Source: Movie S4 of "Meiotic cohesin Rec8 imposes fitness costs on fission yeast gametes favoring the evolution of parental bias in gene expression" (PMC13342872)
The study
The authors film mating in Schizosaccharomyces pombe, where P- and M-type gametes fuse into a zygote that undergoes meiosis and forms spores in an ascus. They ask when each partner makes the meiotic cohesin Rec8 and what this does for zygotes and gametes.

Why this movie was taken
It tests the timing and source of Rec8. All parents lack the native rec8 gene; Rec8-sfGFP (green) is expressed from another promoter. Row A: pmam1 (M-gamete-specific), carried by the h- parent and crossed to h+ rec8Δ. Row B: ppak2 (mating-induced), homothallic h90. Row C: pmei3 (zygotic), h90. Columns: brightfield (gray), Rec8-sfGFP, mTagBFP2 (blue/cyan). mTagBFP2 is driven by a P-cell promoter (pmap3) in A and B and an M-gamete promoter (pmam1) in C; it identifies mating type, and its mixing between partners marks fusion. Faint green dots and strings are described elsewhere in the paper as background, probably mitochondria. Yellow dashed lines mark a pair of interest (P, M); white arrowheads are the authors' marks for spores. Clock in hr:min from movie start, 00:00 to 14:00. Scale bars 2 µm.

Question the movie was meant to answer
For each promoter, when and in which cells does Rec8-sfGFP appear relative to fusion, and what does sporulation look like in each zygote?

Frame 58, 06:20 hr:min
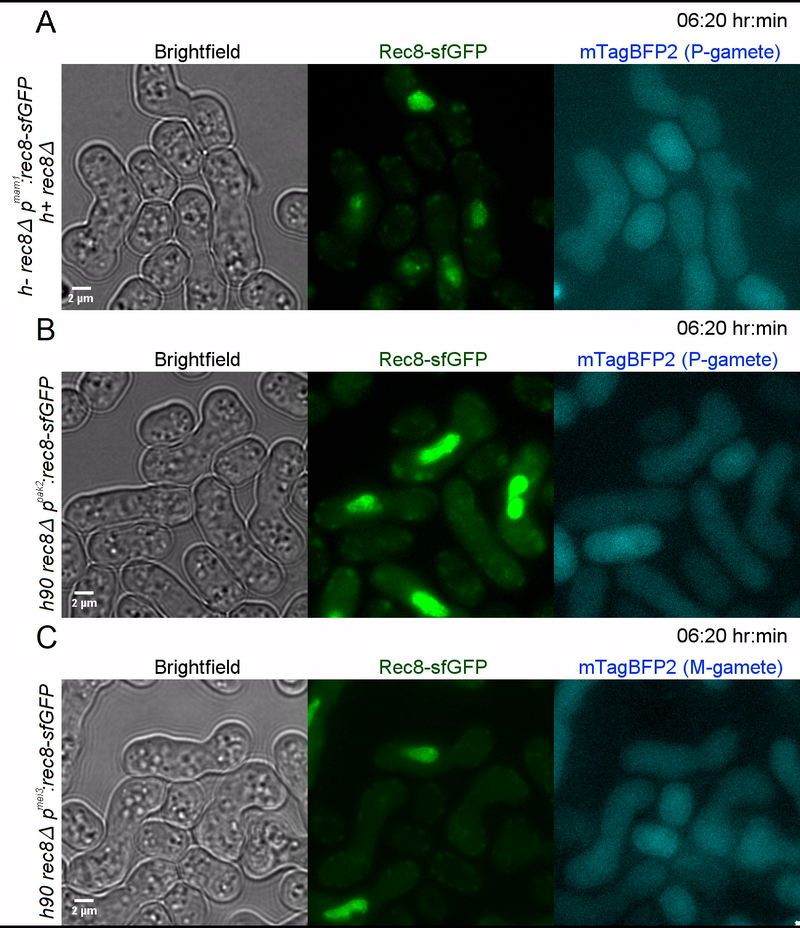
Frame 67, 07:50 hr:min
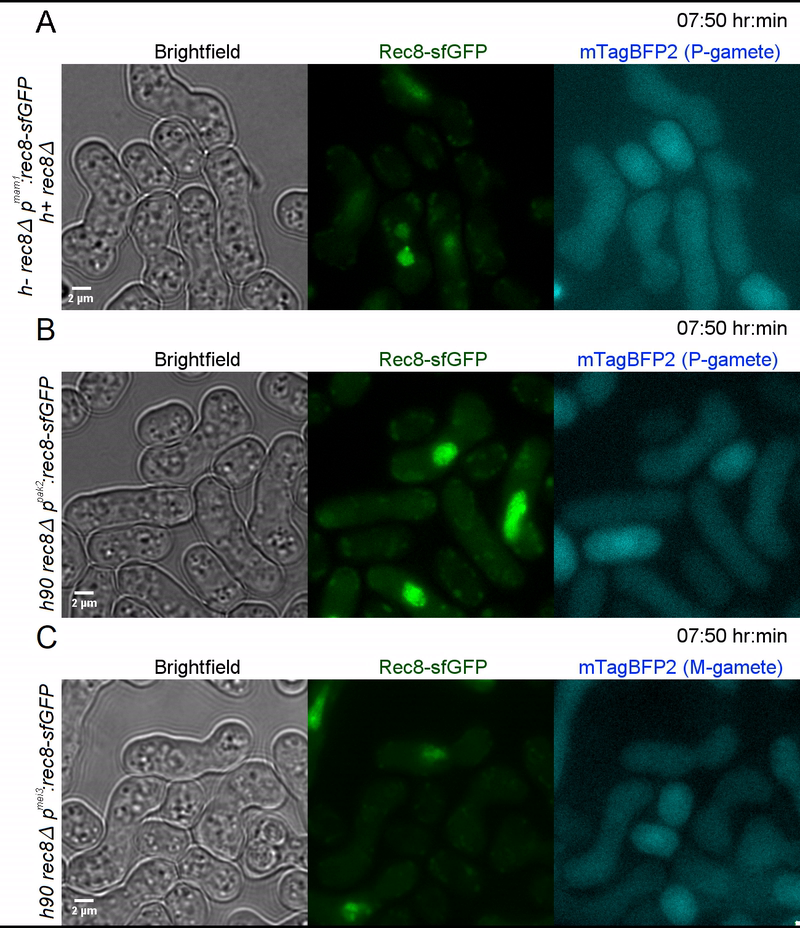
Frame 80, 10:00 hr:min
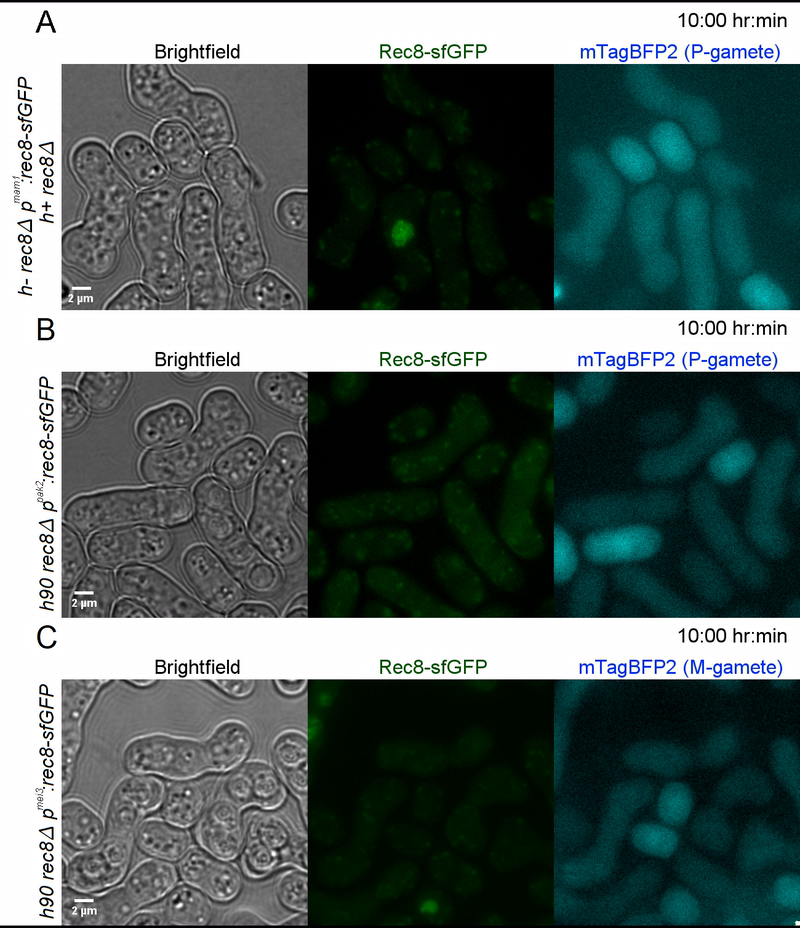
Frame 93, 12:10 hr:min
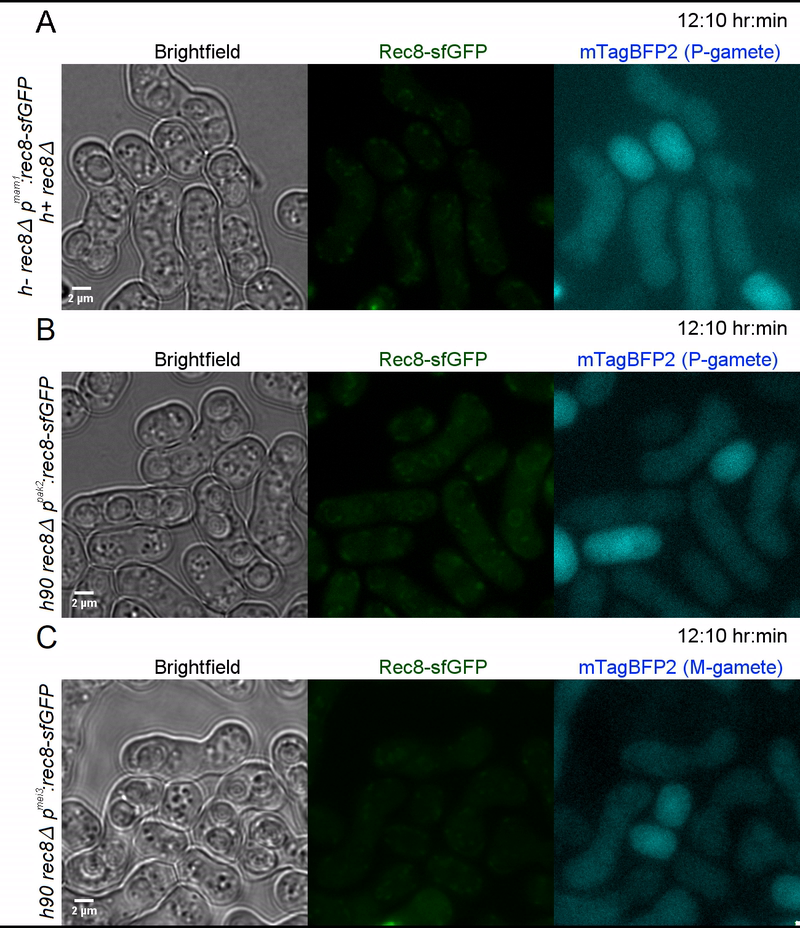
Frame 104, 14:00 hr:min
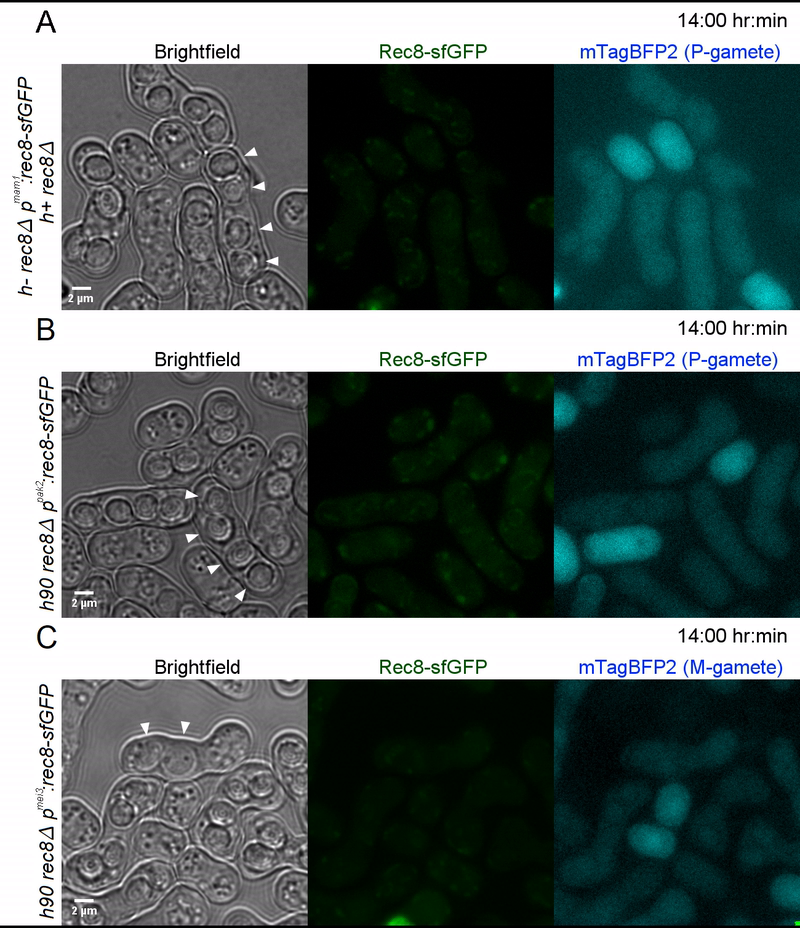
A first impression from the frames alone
The marked pmei3 nucleus parks as a small sphere on one side, loses Rec8 without a visible split, and spores later form only on that side. Seen: the shuttling nucleus becomes compact and round in the P half by about 07:00, stays close to that place through 08:00, and its Rec8 is gone by 08:20 with no two separated patches. Later, two large spores (roughly 3.7 µm against about 2.8 µm in pmam1) lie in the P half and near the neck, while the M half stays granular. Inference: a short, failed or off-centre meiosis I spindle could leave all chromatin on one side, so that large spores hold undivided or unequal genomes. The nucleus's resting position may thus predict where spores form. Only one zygote shows this clearly, and spores out of the focal plane are possible.

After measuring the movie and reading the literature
Late-cohesin zygote makes spores without visible split
One of four yeast zygotes that made a meiotic cohesin late lost it from a single round nucleus without a visible split and then formed two unusually large spores; four of five zygotes given the cohesin only by the M parent, in two other movies, also showed no clear split.

Untested first: this movie has no spindle, histone, membrane or DNA marker, so a failed spindle and unequal genomes cannot be shown or excluded here.

What is seen concerns one zygote of the four pmei3 zygotes followed. Meiotic cohesin Rec8 is made from the pmei3 promoter around fusion. From 06:50 to 08:10 it fills one small compact nucleus that drifts less than 1 um; ten minutes later it is gone, with no patch at either end. A quick division could fall between frames, but nine of nine other zygotes in the same movie, at the same interval, showed stretching, two masses or pole patches, as did three of three wild-type zygotes in Movie S1. Two spores of about 4.4-4.5 um followed in the P lobe, against about 3 um in pmam1 asci. One part of the first reading is wrong: the nucleus rests at the geometric middle of the zygote, which belongs to the longer P lobe. The other three pmei3 zygotes split, and two of them made four spores of unequal size.

Something similar happens where only the M parent carries rec8 (Movies S5, S6). All five such zygotes kept a stationary compact nucleus for 180-360 min, against 10-120 min in 17 zygotes with other Rec8 supply. Four of five showed no separated pole patches at loss. The nuclear marker Pcn1 then showed one nucleus or dot in two, two adjacent dots in one, and was too faint in one. The fifth made a spore in each lobe, which speaks against a general rule. The marked pmei3 zygote scored 130 min, barely above the control maximum, so its delay alone is not convincing. Two control zygotes in S5, viewed every second frame, also lacked clear patches. Arrowed rec8-deletion zygotes in Movie S3 divide, unevenly, so missing Rec8 does not simply copy this outcome.

The best reading is a failed or very short first division followed by Rec8 removal; a normal short first division with a skipped second is a serious rival, since two spores need some separation and two ring-like outlines appear in the P lobe. Rec8 shortage as the cause is inferred. That spores form where the nucleus sat is expected.

The paper reports the aberrant spore number for this zygote, plots aberrant asci (SI Fig. S4G) and counts failed divisions. I found no mention of the compact-stage duration, undivided Rec8 loss or spore size. No other paper was opened; abstracts describe related dyads and checkpoint effects. Z-stacks with histone, tubulin and a spore-membrane marker would decide.

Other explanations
(a) Normal meiosis I missed between 10 min frames or out of focus, with more spores hidden in z: 20%. For: single-plane brightfield; one S5 WT zygote (WT_d) showed no clear patches at the every-second frame I viewed. Against: 9 of 9 neighbours show a split or stretch. (b) A short meiosis I inside the P lobe with meiosis II skipped, giving a dyad: 20%. For: two ring-like outlines about 3.5 um apart at 77-79, two spores, spore size; this shades into the favoured view, differing in whether meiosis I worked. (c) Phototoxic or general slowing: 4%. Against: same-field neighbours divide; but M-only rows are separate fields and strains. (d) Display, bleaching, saturation: 1%. Against: one-frame loss with unchanged cytosolic signal. Sub-claim that resting position predicts spore position: consistent in 3 zygotes looked at (this one, S5 upper, S6 marked), not tested statistically, and expected because spore membranes form around nuclei.

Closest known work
The only paper opened is the source, PMC13342872: same zygote and cross; it reports aberrant spore number and failed divisions. Left as new: the compact stage before Rec8 loss (long in M-only zygotes), Rec8 loss without a split, and the large spores. Abstracts only, not opened: PMC3711041, S. pombe dfp1-r35 gives many dyads with defective Rec8 degradation and no meiosis II: same outcome, opposite Rec8 behaviour. PMC3898714, mouse oocytes, spindle checkpoint in meiosis I depends on a cohesin-determined kinetochore structure: related idea, other organism. PMC7426094, atypical S. pombe spores including diploids and aneuploids. Checkpoint delay with unlinked homologues in S. pombe is recalled, was not returned by three searches, and is an untested lead.

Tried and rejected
Against my reading: (1) 130 min in the marked zygote barely exceeds the control maximum; WT_up (S1) 120, pmam1 top 100, WT_d (S5) 100, P-only_2 80, and C_bottom 70 min in a pmei3 zygote that splits. The criterion tolerates mild stretching and one bad frame. (2) In S5/S6 the controls were viewed every second or third frame: WT_d and P-only_2 showed no clear pole patches (P-only_2 was elongated at frame 70), so lack of patches is not unique to M-only rows at that sampling. (3) M-only_5 (S6 right) was not viewed at its loss (77-80) and later had one spore per lobe. (4) M-only_2 (S5 lower) is slightly stretched at its last bright frame, and about 10% of the length of both S5 zygotes lay outside the close-up crop. (5) M-only_4 (S6 lower) shows an elongated glow at frame 100 and then two Pcn1 dots, so it may have divided over a short distance; no spore was clear by the end. (6) Arrowed rec8-delta zygotes in S3 divide, unevenly. Method failures: the first outline of the marked zygote was wrong, replaced; automatic patch counts after loss picked up mitochondrial dots, so splits were judged by eye; a moving interior dot at frames 70-72 could be residual Rec8 but is no brighter than mitochondrial dots; spore fits in crowded asci are unstable. Duplicate frames occur only before frame 41 and at the end.

